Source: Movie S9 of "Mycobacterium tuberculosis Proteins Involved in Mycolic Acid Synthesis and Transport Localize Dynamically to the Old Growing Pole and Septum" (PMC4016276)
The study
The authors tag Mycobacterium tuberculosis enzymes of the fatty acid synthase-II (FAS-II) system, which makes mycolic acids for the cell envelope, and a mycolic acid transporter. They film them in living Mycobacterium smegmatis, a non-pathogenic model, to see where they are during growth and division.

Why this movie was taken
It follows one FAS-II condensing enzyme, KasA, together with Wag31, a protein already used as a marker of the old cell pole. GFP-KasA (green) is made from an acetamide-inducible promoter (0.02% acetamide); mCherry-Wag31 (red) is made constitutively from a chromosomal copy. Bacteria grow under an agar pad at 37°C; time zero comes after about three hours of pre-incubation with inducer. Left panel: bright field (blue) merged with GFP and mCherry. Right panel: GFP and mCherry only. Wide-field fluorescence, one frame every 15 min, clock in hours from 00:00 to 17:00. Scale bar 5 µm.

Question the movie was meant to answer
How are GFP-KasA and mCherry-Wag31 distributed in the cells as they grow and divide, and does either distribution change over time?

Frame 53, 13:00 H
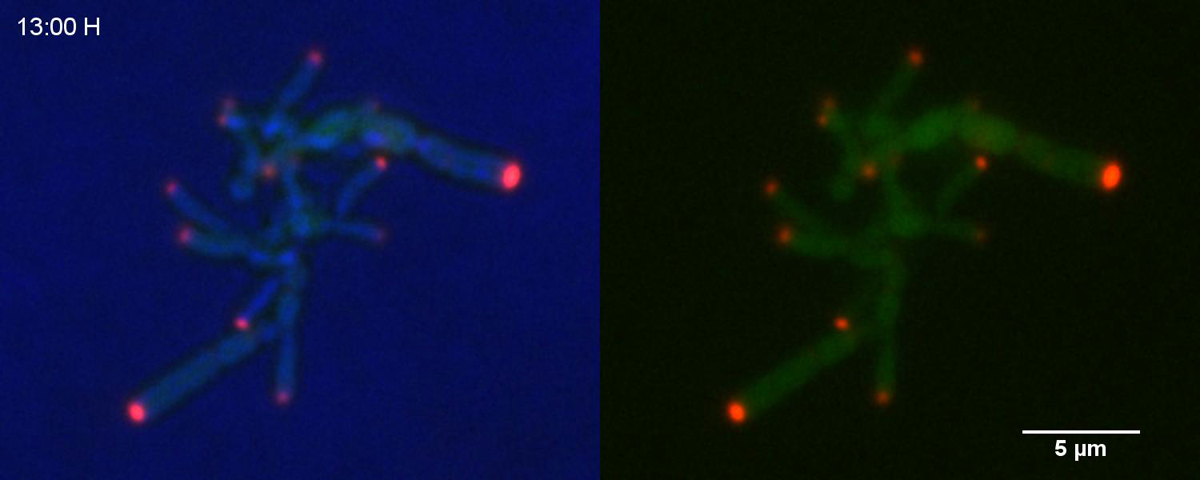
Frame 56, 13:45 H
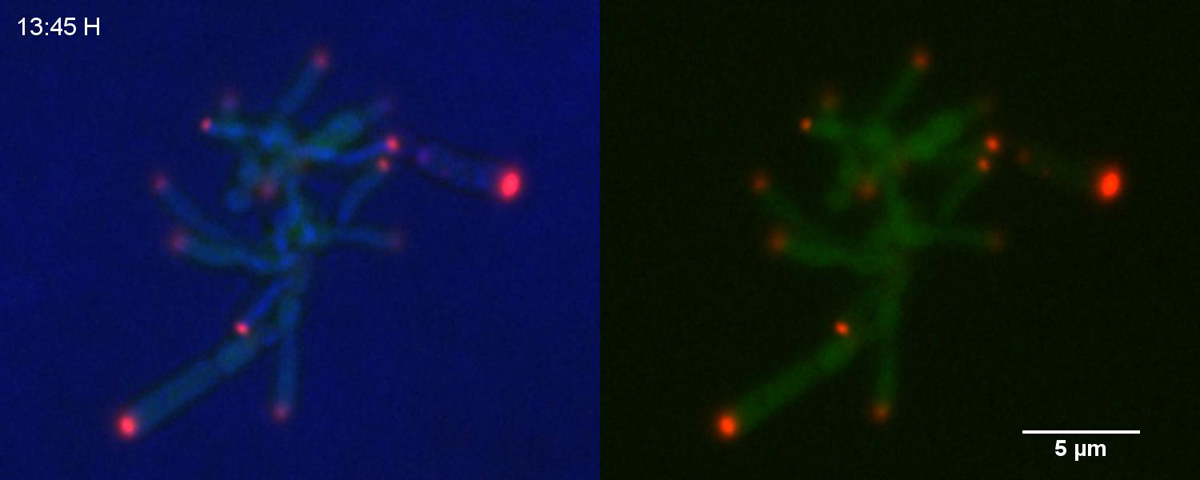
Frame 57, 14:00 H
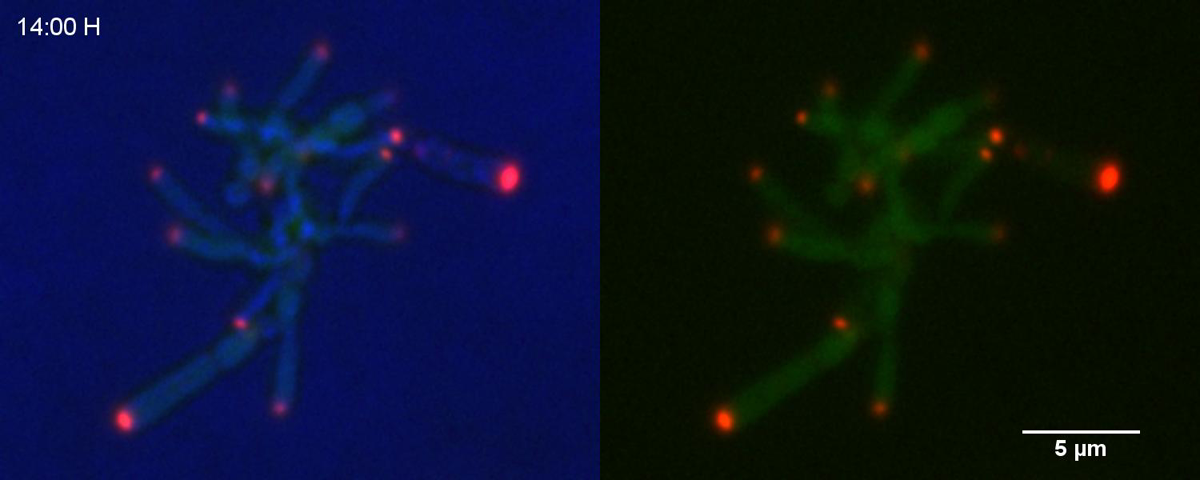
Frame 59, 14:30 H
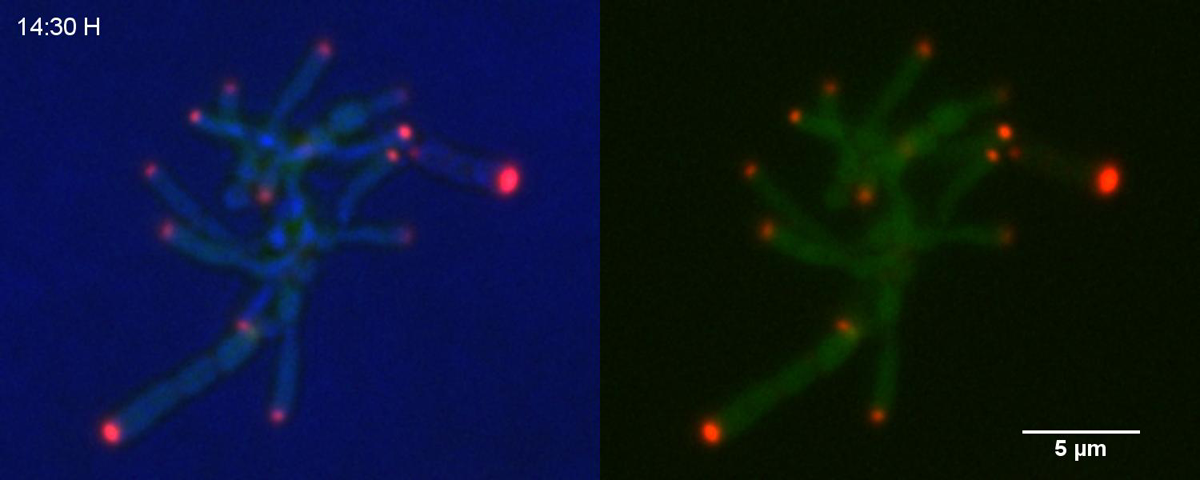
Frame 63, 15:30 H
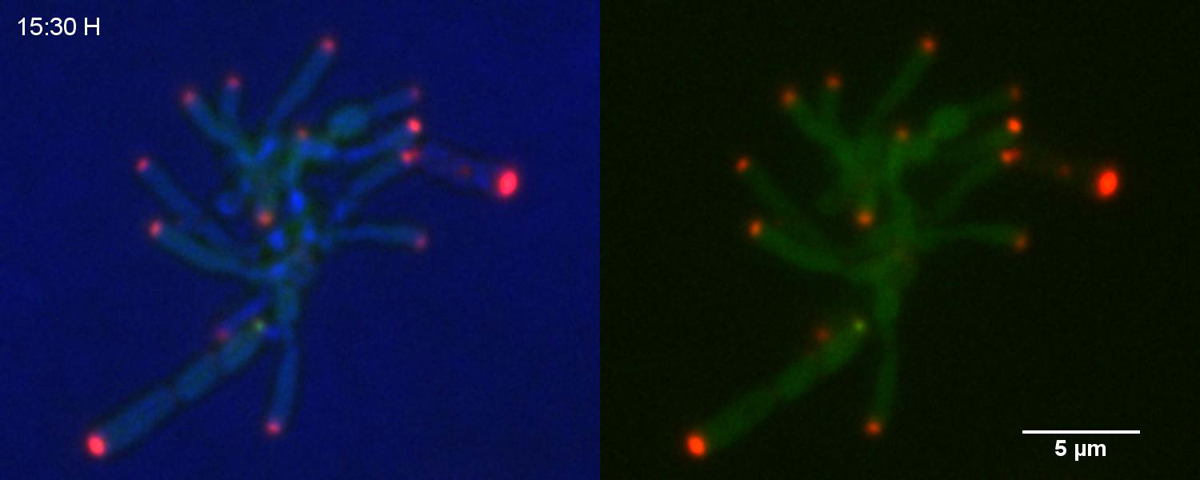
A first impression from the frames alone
Both abruptly lost compartments had a neighbour's Wag31-capped rod lying against them. The middle compartment vanishes between 13:30 and 13:45, exposing a thin rod with a Wag31 tip where mixed signal had been seen. The inner compartment of the sister's arm is mostly lost between 16:45 and 17:00, and again a Wag31-tipped rod that ran alongside is left standing free. In both places the neighbouring compartment keeps its GFP-KasA. The shared geometry suggests that a growing neighbour pole may push, shear or wedge a compartment off its septum, or damage its wall. The alternative is that the compartments die by themselves and simply reveal rods that lie everywhere in this crowded cluster. Two events cannot separate these.

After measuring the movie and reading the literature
Two vanished cell compartments lay beside other rods
In one small bacterial colony two compartments vanished within 15 minutes each with another bacterium's growing tip lying beside them, but the tips had been there for about two hours or more, other touched compartments survived, and a third compartment died with no tip seen touching it, so a push from the neighbour is not shown.

Cause cannot be tested here: there is no membrane dye, no z-stack and only three events. What can be said is narrower than the first reader's suggestion.

Seen: two compartments vanish within one 15-minute step. The middle compartment of the brighter arm falls from 53 to 11 in GFP-KasA and loses its bright-field outline at frame 56; the inner compartment of the sister arm falls from 43 to 12 at frame 69. Each time a Wag31-capped rod is left in view. Background is steady, so this is not focus, bleaching or a splice.

Two corrections. A third compartment, the distal one of the brighter arm, fades from 39 to 10 over frames 52-56 and leaves a wrinkled outline. No foreign tip is detected within 1.4 um of it. So the outer neighbour of the first vanished compartment had not kept its GFP. And contact is old: about 2.75 h before the first loss, though the early spot may be septal, and at least 2 h before the second.

Counting the six compartments of the two arms by eye, 2 of 4 with a tip or rod beside them were lost and 1 of 2 without. Moving one borderline case gives 2 of 3 and 1 of 3. Neither is informative alone. Contact is common: 9 of 15 tips in this movie have a second body nearby, 14 of 19 in the GFP control S6, 18 of 19 in S7, and none of five other movies shows a convincing loss. S6 and S10 are hourly, S4 lacks Wag31, some detector hits were checked only on overview sheets, and the count ignores depth.

Against my reading: both abrupt losses were touched while the untouched one was slow; both tips lay near a septum bounding the lost compartment; the first rod came into focus exactly at the loss. That last point fits release of a pressed rod, but equally a rod revealed or relaxing when the body over it goes. Neither tip clearly advances.

I favour failure of the arms themselves, with the rods as bystanders, at about 60%; spread along the chain and neighbour pushing get about 15% each. Lysis is inferred.

The source reports for this movie only diffuse GFP-KasA with late foci; Figures 2 and 4 show static cells. The nearest paper opened, on isoniazid, shows single M. smegmatis cells lysing asynchronously. What remains new is a small description in one drug-free reporter colony, not a mechanism.

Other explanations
1. Neighbour pole pushes, shears or wedges the compartment off: about 15%. For: 2 of 2 abrupt losses touched; both tips near a bounding septum; tip A comes into focus at loss, as if a vertical constraint were released. Against: 2 of 4 touched compartments survive; hours of contact; no clear tip advance; distal A lost with no tip seen.
2. Death spreads along the chain (distal A, then middle A): about 15%. For: adjacency and order, 45 min apart. Against: inner A survives the remaining 3.25 h; in B no neighbour had visibly died before the loss.
3. The compartment detached or left the focal plane rather than lysing: about 8%. For: no ghost at A, while distal A left one. Against: arm green falls 35% and no displaced body was noticed; a stub remains at B. Weak test: whole-colony green itself varies by 10-15% between frames.
4. Focus, bleaching or splice artefact: about 1%; neighbours and bright field argue against it.

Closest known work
Nearest opened: PMC5589797, M. smegmatis filmed every 15 min under isoniazid, with individual cells lysing while others stay physically intact but dead. Same: asynchronous loss of single mycobacterial cells, two fates. Differs: drug-induced, no neighbour contact or compartment analysis. Also opened: PMC4483258, PonA1 overproduction gives bulges and ectopic poles; no contact-linked loss in the passages read. Abstract or opening only, not opened: PMC2262848 and PMC2912383 (RipA, RpfB, PonA1; septal hydrolysis and lysis risk), PMC12097788 (Wag31), PMC6978421 (AFM pole growth). What is left as new: the description of three compartment losses in one drug-free reporter colony. The neighbour-contact cause would be new but is not shown. Nine searches found no paper on it; that is a limited search of titles and abstracts.

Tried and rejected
Drift, focus, bleaching, duplicated frames: do not explain the losses. Displaced compartment: arm green falls 35%, but colony fluctuation makes this a weak test. Tip advance at loss: none clear. Red rise as warning: distal A red rises 3 to 14 over frames 49-53, middle A is confounded by the hidden tip, so not used. Loss detector: at the strict setting it flags only event A; at the looser one also distal A; event B, in the last frame, needed a separate one-frame version. No hits in S7 or S10; hits elsewhere as stated. S8 upper-right arm was suspected and is dim but persistent. Corrected from my first draft: the statement that tip A was far from a dying septum holds only for the outer septum; it lay close to the inner one.

